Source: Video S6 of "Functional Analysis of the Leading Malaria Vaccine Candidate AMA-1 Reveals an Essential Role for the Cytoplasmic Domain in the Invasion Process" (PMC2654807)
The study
The authors work with blood stages of the malaria parasite Plasmodium falciparum. They study AMA-1, a transmembrane protein of the merozoite (the small form released from a burst infected cell), using tagged and mutant versions, a peptide that binds AMA-1, and live video microscopy of merozoites meeting human erythrocytes.

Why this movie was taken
It shows the treated condition, for comparison with films made without peptide. Parasites carrying 3D7-type AMA-1 (3D7 or a 3D7 line expressing AMA-1-GFP; the caption does not say which) were filmed with 100 µg/ml R1, a strain-specific peptide thought to bind a hydrophobic pocket in the outer part of AMA-1. It is an enlarged section of a longer recording, Video S5. Single panel, greyscale transmitted light, no fluorescent marker shown; 37°C, 5% CO2. The large cell is an erythrocyte and the small body a merozoite. A printed clock runs from 0 to 48 sec; the frame interval for this clip is not stated (1 s in related movies). No scale bar.

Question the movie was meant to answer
How do a merozoite and an erythrocyte behave when they meet in the presence of R1?

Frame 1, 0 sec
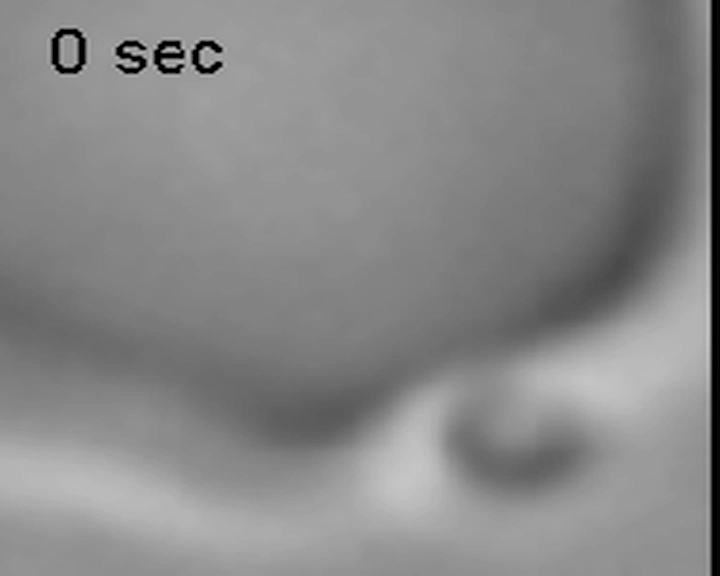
A Plasmodium falciparum merozoite, just over a micrometre long, lies against a human erythrocyte, which it must enter to replicate. In untreated invasions, a merozoite first attaches by any part of its surface, and the erythrocyte membrane often ripples and wraps around it. The parasite then reorients apex-first, and its micronemes and rhoptries release the proteins that build a tight, moving junction. An actomyosin motor pulls the merozoite through this junction into a vacuole. AMA-1 comes from the micronemes and spreads over the merozoite surface. Other work shows its hydrophobic pocket binding RON2, a rhoptry neck protein placed in the host membrane, and R1 occupying that same pocket. The movie can therefore test which steps still proceed when the pocket is blocked: attachment, host deformation, reorientation or entry.

At 0 sec the merozoite is still outside, touching or nearly touching the erythrocyte's edge. The erythrocyte outline curves inward above it and bulges beside it, so the host membrane may already be responding to contact, although one frame cannot exclude a pre-existing cell shape. The merozoite's apex cannot be identified with confidence, and no junction or entry is visible. Unlabelled contrast shows neither AMA-1 nor bound R1.

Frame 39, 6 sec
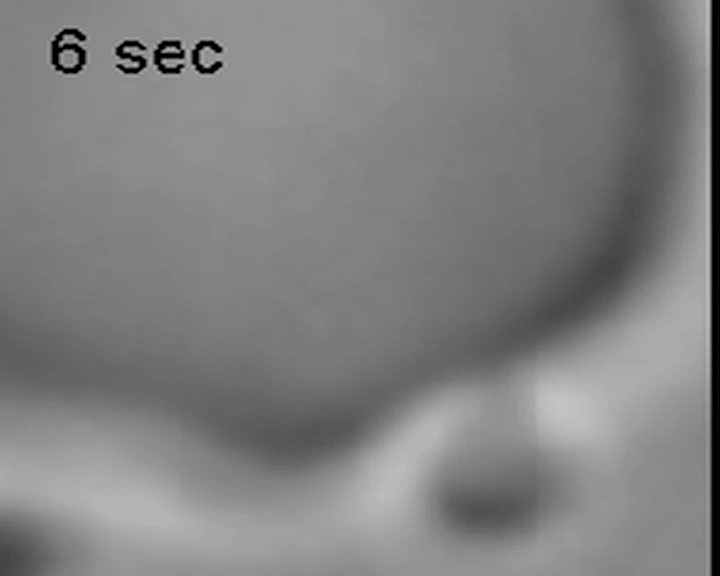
The merozoite pivots on the erythrocyte while staying attached, probably bringing its apical end toward the host. It starts as a broad, curved body lying along the membrane, looks rounder by 2–3 sec, and from 4 sec stretches away from the surface. By 6 sec its dense, wide end points outward and a paler, narrower part bridges to the erythrocyte. That fits the pear shape of a merozoite standing on its apex, though rolling or a focus change could look similar, and the apical organelles cannot be resolved.

If this is reorientation, R1 has not prevented attachment or turning, so these steps may not need the AMA-1 pocket. The bulk of the parasite remains outside and sits slightly farther from the membrane, with no sign of entry. The erythrocyte's bulge and neighbouring hollow persist without a clear new wave of wrapping, so they could be a sustained response or simply the cell's existing shape.

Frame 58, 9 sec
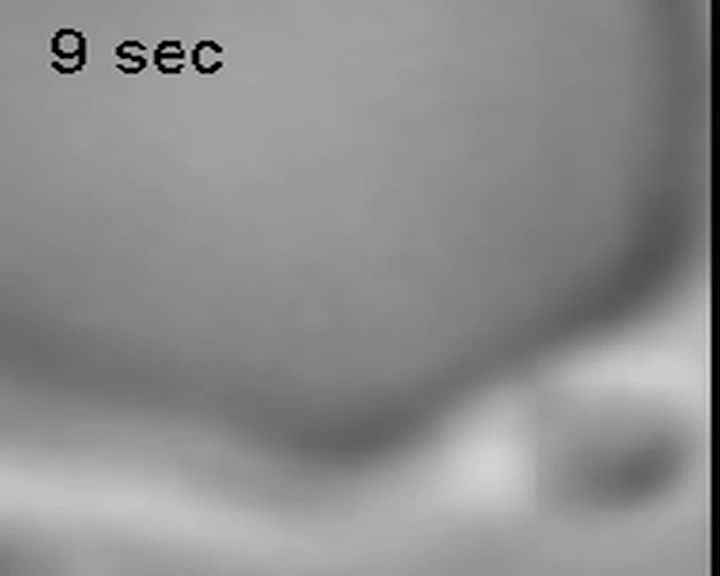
The merozoite stays tethered but does not hold the pose it had at 6 sec. Within about a second it swings sideways along the erythrocyte edge, away from the bulge, then keeps roughly that place. As the erythrocyte shifts between 8 and 9 sec, the parasite moves with it, which suggests that it is still attached despite the bright gap between much of its body and the host.

The merozoite appears pale and ring-like at 7 sec, then its outer end becomes dense again by 9 sec, with only a faint link toward the host. It is probably rolling or tilting about a small contact, perhaps its apex, though focus also changes its contrast. This mobility weakens the idea that it had settled into a fixed apical attachment at 6 sec.

The bulge does not follow the parasite, so it is more likely existing cell shape than local wrapping. No entry is visible; continued swivelling would fit attachment without a committed junction, but three seconds cannot show that R1 is the cause.

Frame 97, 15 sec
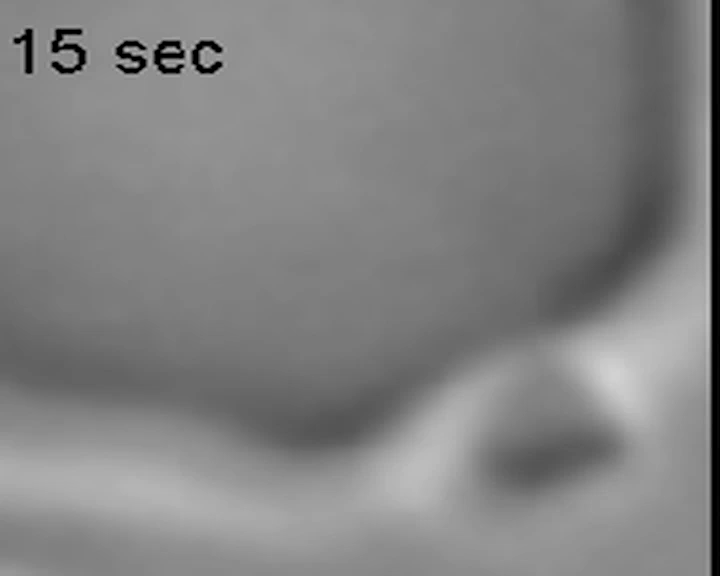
The merozoite again stands on the erythrocyte by a narrow end, the clearest sign so far of apical contact. Between 10 and 12 sec its body fades, probably as it tilts out of focus, then by 13 sec it is sharp again and closer to the bulge. At 14–15 sec it tapers to the membrane, with its dense, broad end, probably the nucleus-containing rear, pointing outward. The return of the 6 sec pose makes repeated pivoting about a persistent tip contact more likely than free rolling, although the apical organelles remain unresolved.

If this is the apex, the merozoite can find and hold this orientation in R1, using adhesins that do not need the AMA-1 pocket. The erythrocyte's dark rim weakens at the contact, which could be slight local deformation or optical overlap. The parasite changes outline from pear-shaped to triangular, but it shows no moving constriction and stays wholly outside, so there is no evidence of entry through a junction.

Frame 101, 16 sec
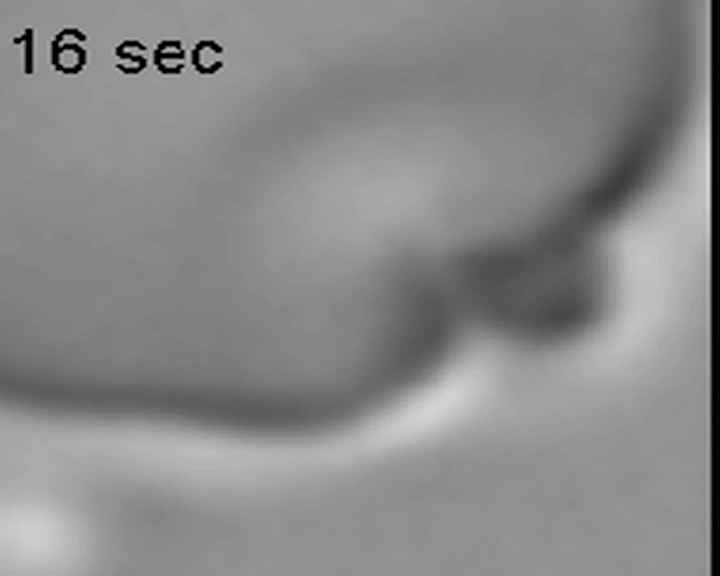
The erythrocyte deforms abruptly around the attached merozoite, the first convincing host response in this clip. Within about a second its edge folds inward at the contact, so the parasite, which stood out on a narrow tip at 15 sec, now sits broadly against the membrane in a notch, with a thick lip of host cell beside it. A pale area bounded by a faint dark arc appears inside the erythrocyte next to the notch, which suggests that the surface is dimpled or creased well beyond the contact. Focus also shifted and sharpened the rim, but it cannot easily explain the new outline.

The merozoite is probably pulling on the membrane through adhesins coupled to its actomyosin motor, perhaps helped by host membrane wrapping along it. R1 therefore does not appear to block strong deformation, which probably needs no AMA-1 pocket. Much of the parasite still projects outside, and the notch alone shows neither a tight junction nor entry.

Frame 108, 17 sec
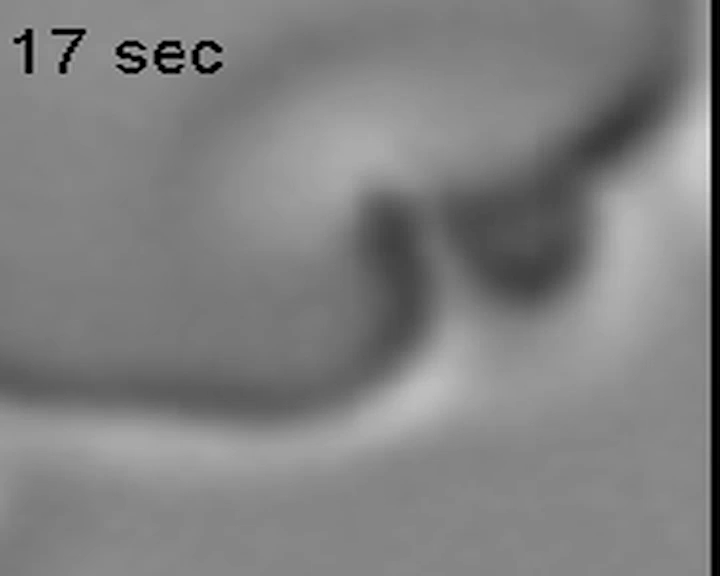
The erythrocyte's indentation deepens, and the merozoite moves inward with it. The membrane fold beside the parasite now runs farther into the cell as a steep, thick wall, and the host edge on the parasite's other side retreats too. The far edge of the erythrocyte shifts much less, so this is local deformation, not simple cell drift. The pale area and its surrounding arc also spread, as expected if the bending extends well beyond the contact.

A narrow pale cleft separates the fold from much of the parasite's flank. That weakens close wrapping as the driver and favours inward pull or push at the merozoite's base, probably by its motor acting through adhesins, although active changes in the host membrane skeleton remain possible. The merozoite keeps a broad, rounded outer end and shows no travelling constriction, so it is probably carrying the membrane inward rather than crossing it. Strong deformation in R1 thus lasts beyond a single frame, still without visible entry.

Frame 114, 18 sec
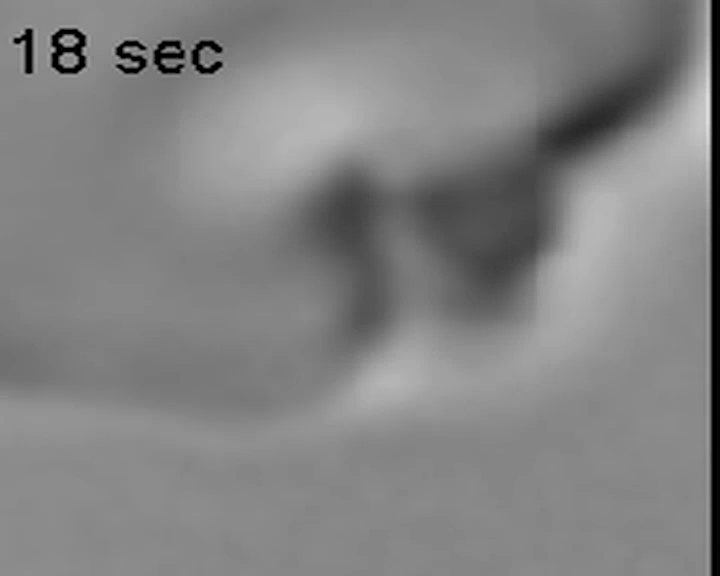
The erythrocyte's fold keeps reshaping for a third second, but the merozoite has stopped moving inward relative to its host. It shifts by about a quarter of its width, in the same direction and by nearly the same amount as the host rim on both sides of it, and most of the erythrocyte moves the same way. The whole cell is therefore drifting and carrying the parasite along, as expected if its base is still attached. Only the fold's inner end travels clearly farther than this, bending from a smooth wall into a kink as the pale area beside it advances. The inward phase has probably stalled while the buckle still spreads through the elastic membrane skeleton. The cleft along the parasite's flank stays open, which gives no support to tight wrapping.

The erythrocyte's edge on the fold side loses its dark rim while the rim beyond the parasite stays strong, so the host cell has probably tilted or bulged out of the focal plane there, although refocusing could contribute. The merozoite's outer end looks blurred and tapered, but compression distorts that flank, so this is not evidence of a junctional constriction. Most of its body remains outside, so R1 is still compatible with sustained deformation without visible entry.

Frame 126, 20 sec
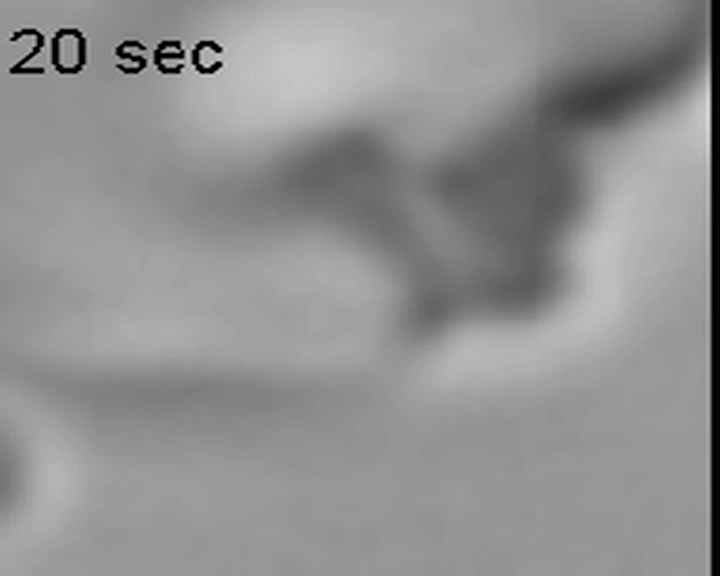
The erythrocyte now folds around the merozoite's flank, rather than only being dented beneath it. By 19 sec the host lobe has swung toward the parasite, and its outer lip meets the parasite's outer end; by 20 sec the cleft between them is a thin slanting slit. The fold's inner end meanwhile bends away from the parasite into a long, arched crease. Spreading of the crease suggests that stress at the contact is buckling a wide area of the spectrin-supported membrane, although the cell's contrast and focus have changed too.

This closing cleft revises my earlier inference: wrapping cannot be dismissed, and may follow inward pulling. Adhesion could draw the two surfaces together, or the buckled lobe could simply be pressed sideways against the parasite.

The merozoite's outer end looks broad and blunt again, so its taper at 18 sec was probably distortion. Its outer side still borders the medium, with no ring-like constriction, so this is partial embracing in R1, without visible entry.

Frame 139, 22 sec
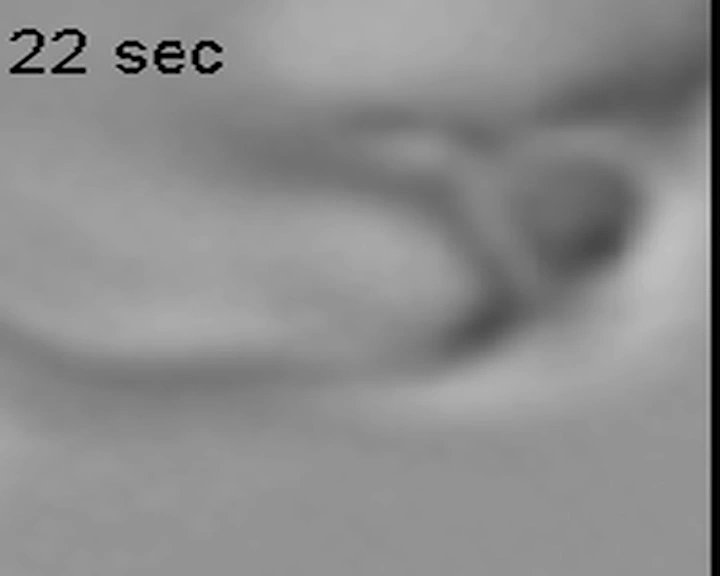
The erythrocyte's folded lobe swings back outward, and the merozoite moves outward with it by roughly 0.4 of its width, reversing the inward movement of 16–17 sec. Part of the sideways shift up to 21 sec is shared by the whole cell, but the outward part is not. The lobe's tip rounds out beside the parasite while the edge on that side sharpens again. This suggests that the spectrin-supported membrane is recoiling or rolling back into focus, perhaps because the parasite's pull has eased or the buckle has shifted.

By 22 sec the merozoite is a distinct round body cupped between the lobe and the opposite host edge. A pale band, partly an optical halo, separates it from both, and the cleft continues inward to a small pale pocket. The dark patch linking lobe and parasite fades after 21 sec, so the broad, blunt outer end I described at 20 sec probably included overlapping host membrane or image distortion.

Tight wrapping is therefore less likely, though the cup persists. The halo could resemble a vacuole, but the merozoite's outer side still faces the medium and no constriction appears, so in R1 strong deformation has still not led to visible entry.

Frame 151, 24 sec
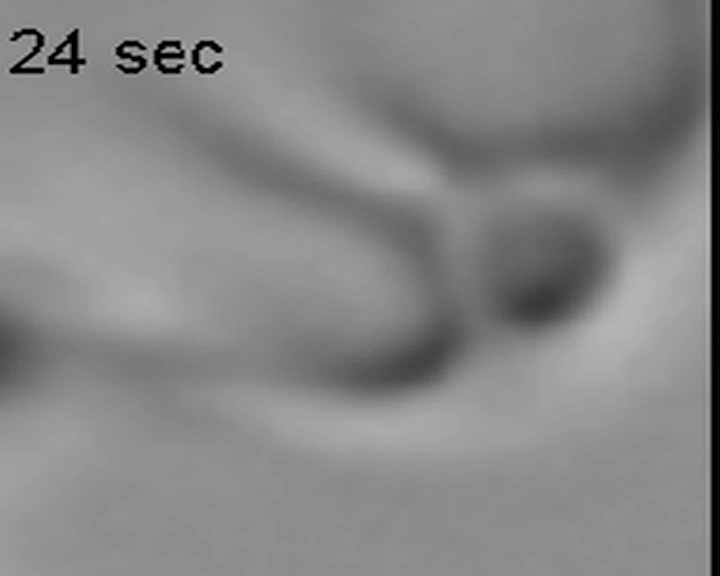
The erythrocyte's fold opens while the merozoite stays at its mouth, so the host is probably still relaxing or changing shape after the strong buckling of 16–20 sec. The small pale pocket seen at 22 sec lengthens into a channel between two diverging dark edges. The lobe's tip rounds and draws back, while the opposite edge advances with the parasite. That looks more like a deep furrow seen from a new angle than a vacuole, although a second, overlapping cell edge cannot be excluded.

The merozoite travels farther outward and keeps its spacing from the opposite edge, as expected if it is still tethered near the furrow's mouth. Its densest part shifts around its outer side, suggesting a slight roll, though focus could do this too. It remains round, with no loss of exposed body and no constriction. In R1, then, the host surface is reshaping around an attached parasite without the steady inward passage of invasion.

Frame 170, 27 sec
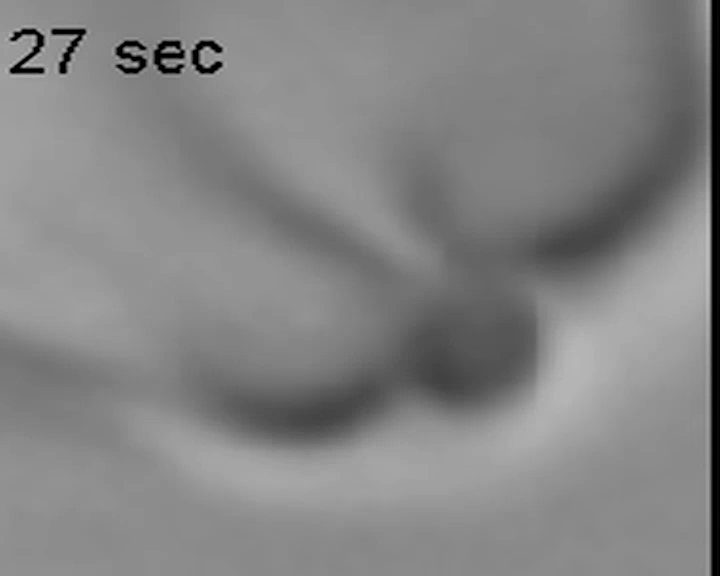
The erythrocyte closes around the merozoite's inner side again, with its creases converging on the parasite's attachment site. Little changes until 25 sec. By 26 sec the pale gaps on the merozoite's inner side have largely gone, and by 27 sec the parasite sits in the notch between two rounded host lobes, at the tip of a narrowing channel. This pattern favours one puckered host surface anchored at the merozoite over a second overlapping cell, and the rapid loss of the halo argues against a vacuole.

The host edge beyond the channel advances more than the opposite lobe shifts, so the erythrocyte is reshaping as well as drifting. The merozoite travels with it, probably held by adhesins while the elastic membrane skeleton relaxes and pushes the lobes together; renewed motor pulling is also possible.

The merozoite keeps its size and exposed outer side, without a constriction (its straight flank is compression). Close contact has therefore returned in R1, but entry is still not visible.

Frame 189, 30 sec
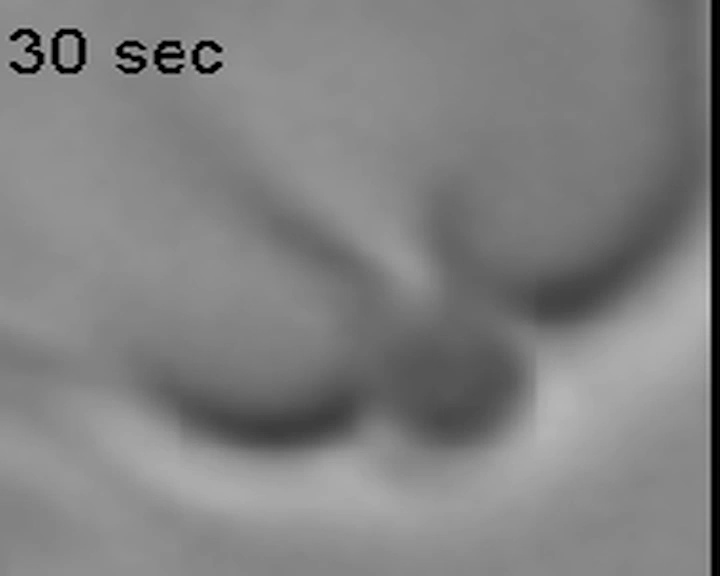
The erythrocyte keeps unfolding around the merozoite, which is carried outward rather than drawn in. Little happens until 28 sec. By 29 sec the parasite and the neighbouring lobe on the far side of the channel have advanced together, while the other lobe moves outward much less. By 30 sec the merozoite projects about as far as that lobe, and the indentation between them is clearer. Part of the sideways motion is shared by parasite and host, so it is probably drift, but the unequal advance of the lobes shows real reshaping.

The merozoite stays where the host creases converge, so its adhesins probably still anchor it as the elastic membrane skeleton recovers. The channel's inner end broadens slightly, as expected if the pucker is loosening, which makes renewed motor pulling less likely than it seemed at 27 sec. The parasite remains round and full-sized, with no constriction. In R1, attachment is outlasting the strongest deformation without visible entry.

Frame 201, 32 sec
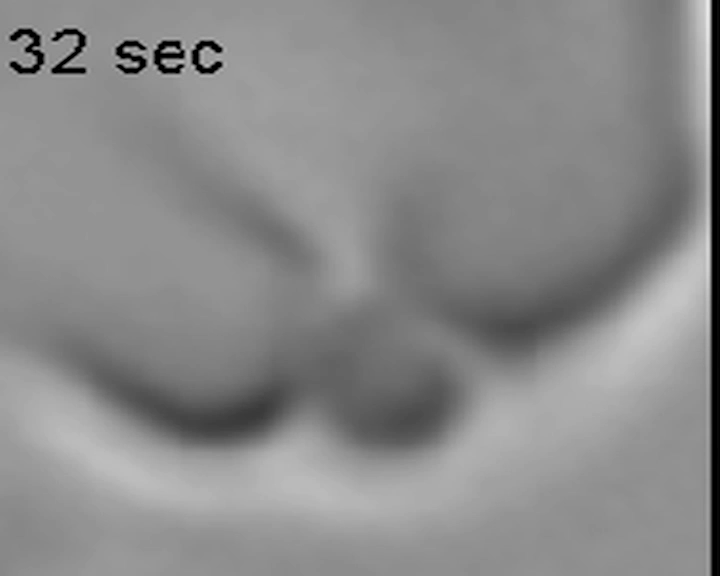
The erythrocyte continues to relax around the merozoite, which is still tethered where the host folds meet. Most of the sideways movement is shared by the parasite and the neighbouring lobe, so it is mainly drift. The lobe across the channel lags sideways but advances outward, so the indentation beside the parasite becomes shallower. Between 31 and 32 sec the channel's dark walls weaken near the parasite and one now ends short of it, as expected if the elastic membrane skeleton is smoothing out the pucker, although focus changes too.

A narrow pale gap now separates the merozoite from the advancing lobe, while its inner side stays joined by a grey bridge to the other lobe and the fold. Contact is probably shrinking to that side, which argues against wrapping. The parasite's density shifts into an outer crescent, suggesting a slight tilt or refocusing. It keeps its size and exposed outer side, without a constriction, so in R1 attachment persists as deformation fades, still without visible entry.

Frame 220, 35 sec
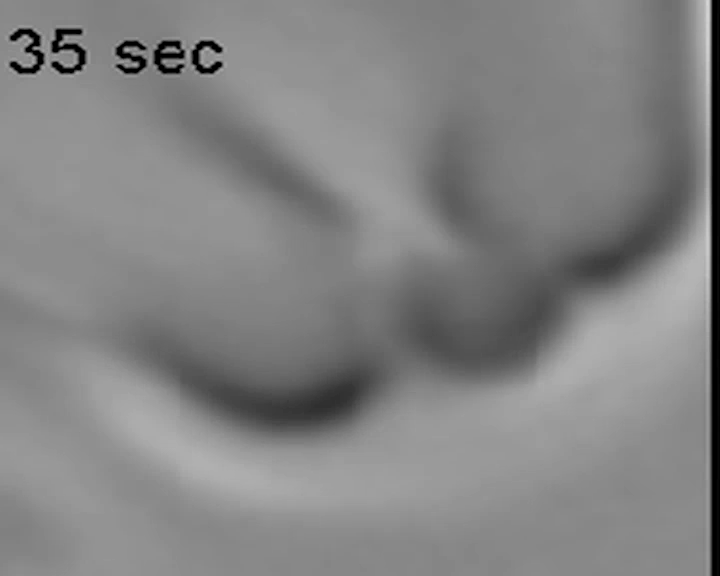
The merozoite shifts its main contact to the other host lobe and moves inward with it, so the steady relaxation I described at 32 sec has been interrupted. By 33 sec the gap on that side has closed, while a dark bridge still joins the parasite to its former neighbour. By 34 sec this bridge thins and the parasite looks flattened between the lobes. At 35 sec a paler strip separates it from the first lobe, and its inner side blends into the second. Shared sideways drift continues, but the parasite and second lobe retreat inward well beyond the first lobe's shift, so the host is reshaping again.

The merozoite probably pivoted or rolled on adhesive contacts. Renewed motor pulling could draw the lobe in, but passive recoil or tilting of the erythrocyte could also carry it. My idea that contact was shrinking to one side now looks wrong.

Although the merozoite sits deeper between the lobes, its outer side remains exposed without a constriction. In R1 it stays attached and mobile, still without visible entry.

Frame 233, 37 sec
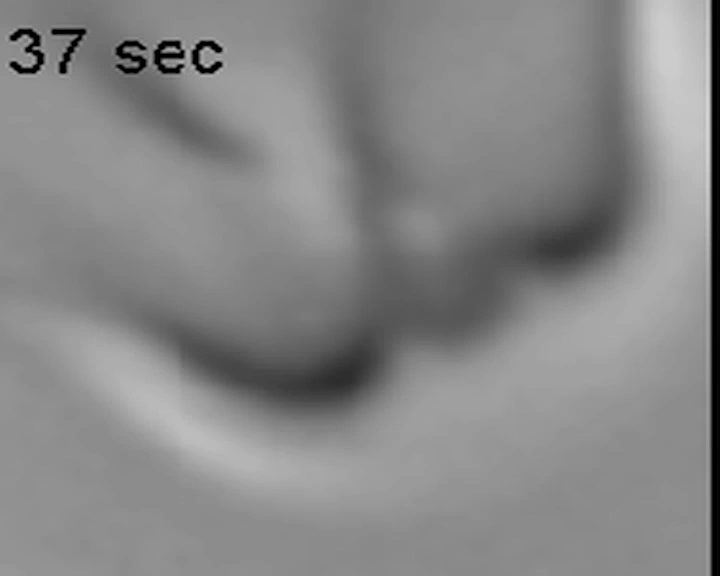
The erythrocyte's two lobes close in on the merozoite, which now bridges both again. From 36 sec the far lobe moves toward its neighbour, which shifts slightly the opposite way, so the host is squeezing together rather than only drifting. By 37 sec the pale strip on the parasite's other side has gone, making the contact switch I described at 35 sec look like a brief pivot.

The crease on the second lobe's side straightens and lengthens from the merozoite deep into the host, while the opposing crease withdraws from the contact. The deformation is therefore being redistributed, probably as the elastic membrane skeleton buckles along a new line; pulling by the parasite or tilting of the erythrocyte could drive this.

The merozoite shows less clear outline and loses its sharp outer crescent. Partial engulfment could explain this, but so could overlap or defocus. Part of it still protrudes, with no constriction, and the pale spot beside it is too indistinct to call a vacuole, so R1 remains compatible with renewed deformation, still without visible entry.

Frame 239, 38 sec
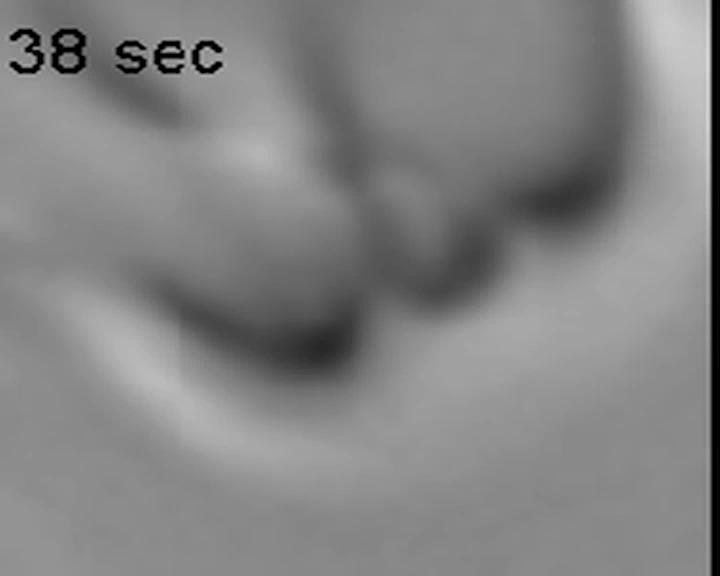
The merozoite stands out again as a separate body between the two host lobes, so its blurred outline at 37 sec was probably overlap or defocus, not partial engulfment. Its outer side is once more a dense, rounded crescent, with clearer notches against both lobes. Both lobes and the parasite retreat toward the erythrocyte interior together, so much of this movement is shared drift or host recoil. The lobe bordering the long crease retreats somewhat more than the merozoite, leaving the parasite slightly more exposed on that side.

The erythrocyte is still reshaping: the long crease tilts while keeping its end at the parasite, and the opposing crease withdraws further. This fits a membrane skeleton buckling around an adhesive anchor.

The pale spot beside the merozoite lengthens into a streak behind its crescent. This could be the parasite's paler body or a narrow cleft, and is insufficient evidence for a vacuole. Without a constriction or loss of exposed body, there is still no visible entry in R1.

